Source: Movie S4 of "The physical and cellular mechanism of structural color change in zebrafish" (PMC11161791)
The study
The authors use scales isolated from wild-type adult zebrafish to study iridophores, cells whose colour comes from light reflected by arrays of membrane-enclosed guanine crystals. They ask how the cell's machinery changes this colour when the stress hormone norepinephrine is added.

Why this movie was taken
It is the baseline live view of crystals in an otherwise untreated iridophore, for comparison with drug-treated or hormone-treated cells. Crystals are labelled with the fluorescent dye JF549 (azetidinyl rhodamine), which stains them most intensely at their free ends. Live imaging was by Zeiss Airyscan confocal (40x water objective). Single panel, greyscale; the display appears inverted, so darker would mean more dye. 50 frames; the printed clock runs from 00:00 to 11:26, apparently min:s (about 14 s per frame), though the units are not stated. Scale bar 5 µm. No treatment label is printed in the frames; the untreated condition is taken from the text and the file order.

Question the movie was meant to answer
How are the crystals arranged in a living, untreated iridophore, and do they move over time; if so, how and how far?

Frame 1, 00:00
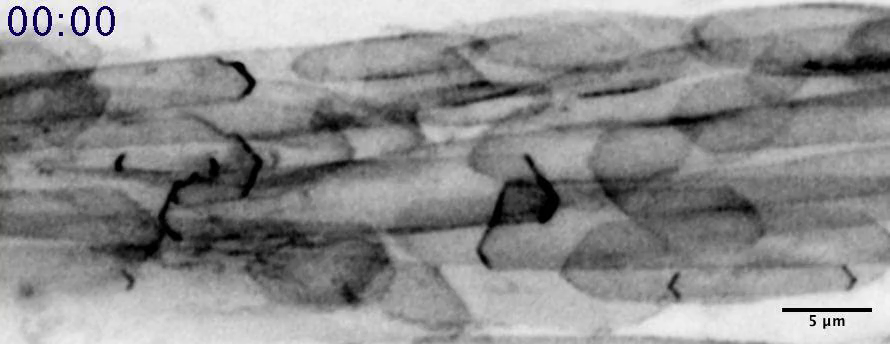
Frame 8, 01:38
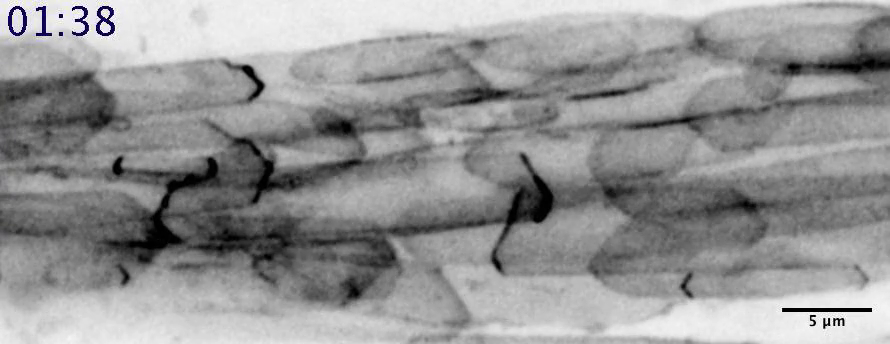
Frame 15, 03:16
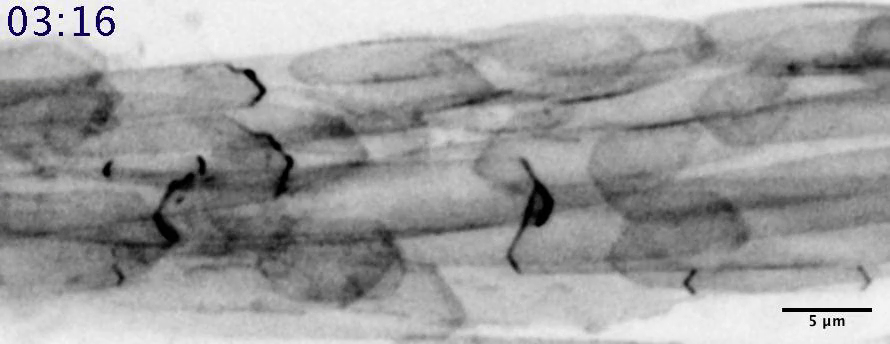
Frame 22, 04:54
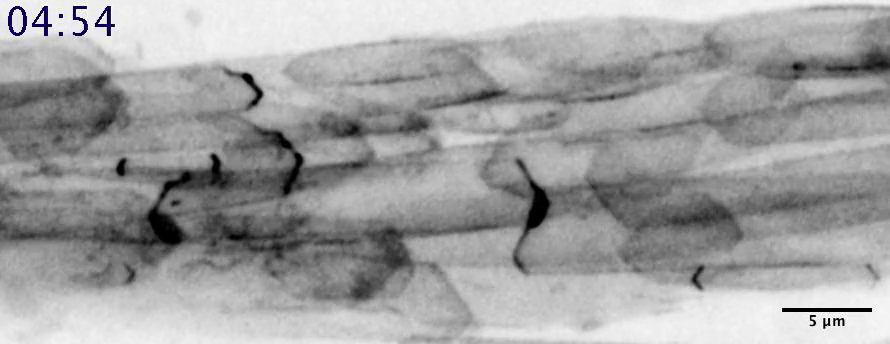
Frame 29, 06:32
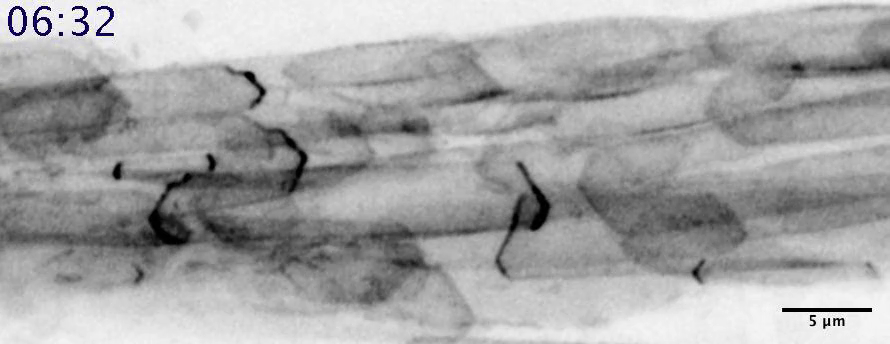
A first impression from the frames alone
Crystals seem to fall into two classes, with strongly or weakly JF549-marked ends, which focus and covering do not fully explain. Frames: the large rounded plates have crisp edges beside the bold tip, so they are near focus, and parts of their ends lie over uncrowded cytoplasm. Their tips still stay faint for the whole movie, while the bold tip next to them stays intense. Note 0 suggested covering or defocus, and these in-focus, exposed faint ends weaken that. Inference: bold ends may hold a membrane or lumen pocket beyond the crystal facet, a different facet chemistry, or a site of growth, and faint ends may fit their membrane tightly. This could reflect iridosome age or which end carries transport machinery.

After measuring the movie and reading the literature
Three crystals show strong dye at both ends
In one living zebrafish iridophore, the three strongly marked crystals whose two ends could be paired by their shared movement carry a strong dye band at both ends, while some neighbouring crystals show only faint ends, for reasons the movie cannot settle.

First, what could not be tested. No z-stack exists, so depth and tilt cannot be excluded. The display is clipped, the ends were picked by eye, and there is one untreated cell. The only other JF549 movie, of a nocodazole-treated cell, does not show a clear split. My test for bias in pairing failed. The reader's claim of two classes that focus does not fully explain is therefore undecided.

What is seen is real. In this iridophore some crystal ends carry an intense JF549 band and others nearby are faint. End contrast was 28-148 for ten bold ends and 15-50 for nine faint ends in frame 1, overlapping where tips overlay other structures, and 70-144 against 3-33 in frame 36.

Focus evidence points both ways. Three faint ends have ridges as narrow as bold ones (0.33-0.36 µm), but six are as wide or wider than the widest bold end, and by edge gradient the faint edges are 8-50% wider. Three bold tips in the lower right faded while six elsewhere did not. A crystal sinking or tilting can thus lose its bold look.

The useful addition is pairing. Crystals shuttle independently, so two ends of one crystal can be recognised from shared motion, whatever their brightness. Three bold crystals, 5.2, 9.9 and 21.4 µm long, were paired with correlations of 0.88-1.00 against time-shifted controls of 0.38 or less, the 9.9 µm one only before it faded. All three are bold at both ends. One rounded 6.5 µm plate was faint at both ends, but its edges are among the blurriest. A second faint plate failed in the second half. Most other ends have no identified partner, so mixed crystals may exist.

The narrow conclusion is that strong end staining, where it could be followed, is shared by both ends of a crystal (3 of 3), which does not fit a mark on one motor-bearing end. Whether neighbours truly lack it or merely lie at another depth is open. Facet binding or a lumen pocket are possible causes, both untested. Facet growth (PMC12464799) and early lumen (PMC9756333) are described in larval zebrafish without dye.

The source paper says generally that JF549 stains free ends most, and Fig. 4A displays bold and faint edges without remark. The crystal-to-crystal unevenness and two-ended pairing were not found in print. A z-stack with a membrane marker would decide.

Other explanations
1) Depth, focus or tilt decides which plates look bold: about 35%. A plate lying flat in the optical section would be bold at both ends, so two-ended boldness does not exclude this. For: B7-B9 fade locally; faint edges average wider, including F7. Against: F4, F5, F8 ridges as narrow as bold ones, B5-B6 bold at both ends over 21 µm for 11 min.
2) Overlap or masking: about 8%. F4 and F8 are exposed over light background yet faint (ridge 18, 20). Overlap does account for low readings at B2 and B6.
3) Display clipping: about 7%. Real, but unclipped B8-B10 still read 80-109 in frame 1 against 15-50.
4) A growth site, iridosome age or one motor-bearing end: untested. A mark on only one end does not fit the 3 paired bold plates. Age is not measured; the 21 µm bold plate makes simple youth unlikely (inference).
5) The central bold 'pair' as one object: rejected; B6 and B7 move independently (r -0.02).

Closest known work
Nearest: PMC11161791 (source; passages, Figs 1-4 and supplement opened). Same dye and apparently same cell; reports strong end staining in general. Left as new: within this cell the staining is uneven between crystals, and 3 of 3 paired bold crystals have it at both ends.
PMC12464799 (passages opened): zebrafish larval-eye crystals are elongated hexagons with a faster-growing (012) facet; a possible reason for end binding, but no dye and no end classes.
PMC9756333 (passages opened): early zebrafish iridosomes have a lumen around the crystal, later tightly engulfed; larval, no dye.
PMC9898273 (passages opened): scallop crystals with sheets on (100) faces and tight membranes; different animal, no end dye.
Six searches found no other JF549 crystal study.

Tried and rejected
Detection-bias test: one end of each bold pair was dimmed artificially and re-tracked. Correlation survived at 10-20% brightness (0.74-0.98) but also at 0% (0.44-0.93), so the dimming leaked motion and the test says nothing; bias towards bold partners stays open. Blind co-motion search ranked the three bold pairs and F7 first and did not list F4; its block-shift null gave 0-85 hits and is not relied on. Box ridge score was biased by crossing edges; replaced by traced arcs. Tracking drifted for F3 and F8 and lost B9 and B10 late, so no mobility comparison is claimed. Median-subtracted B8-B9 over all frames was only 0.57, because of that loss. S4-S5 Hessian comparison not used: pixel density differs twofold.

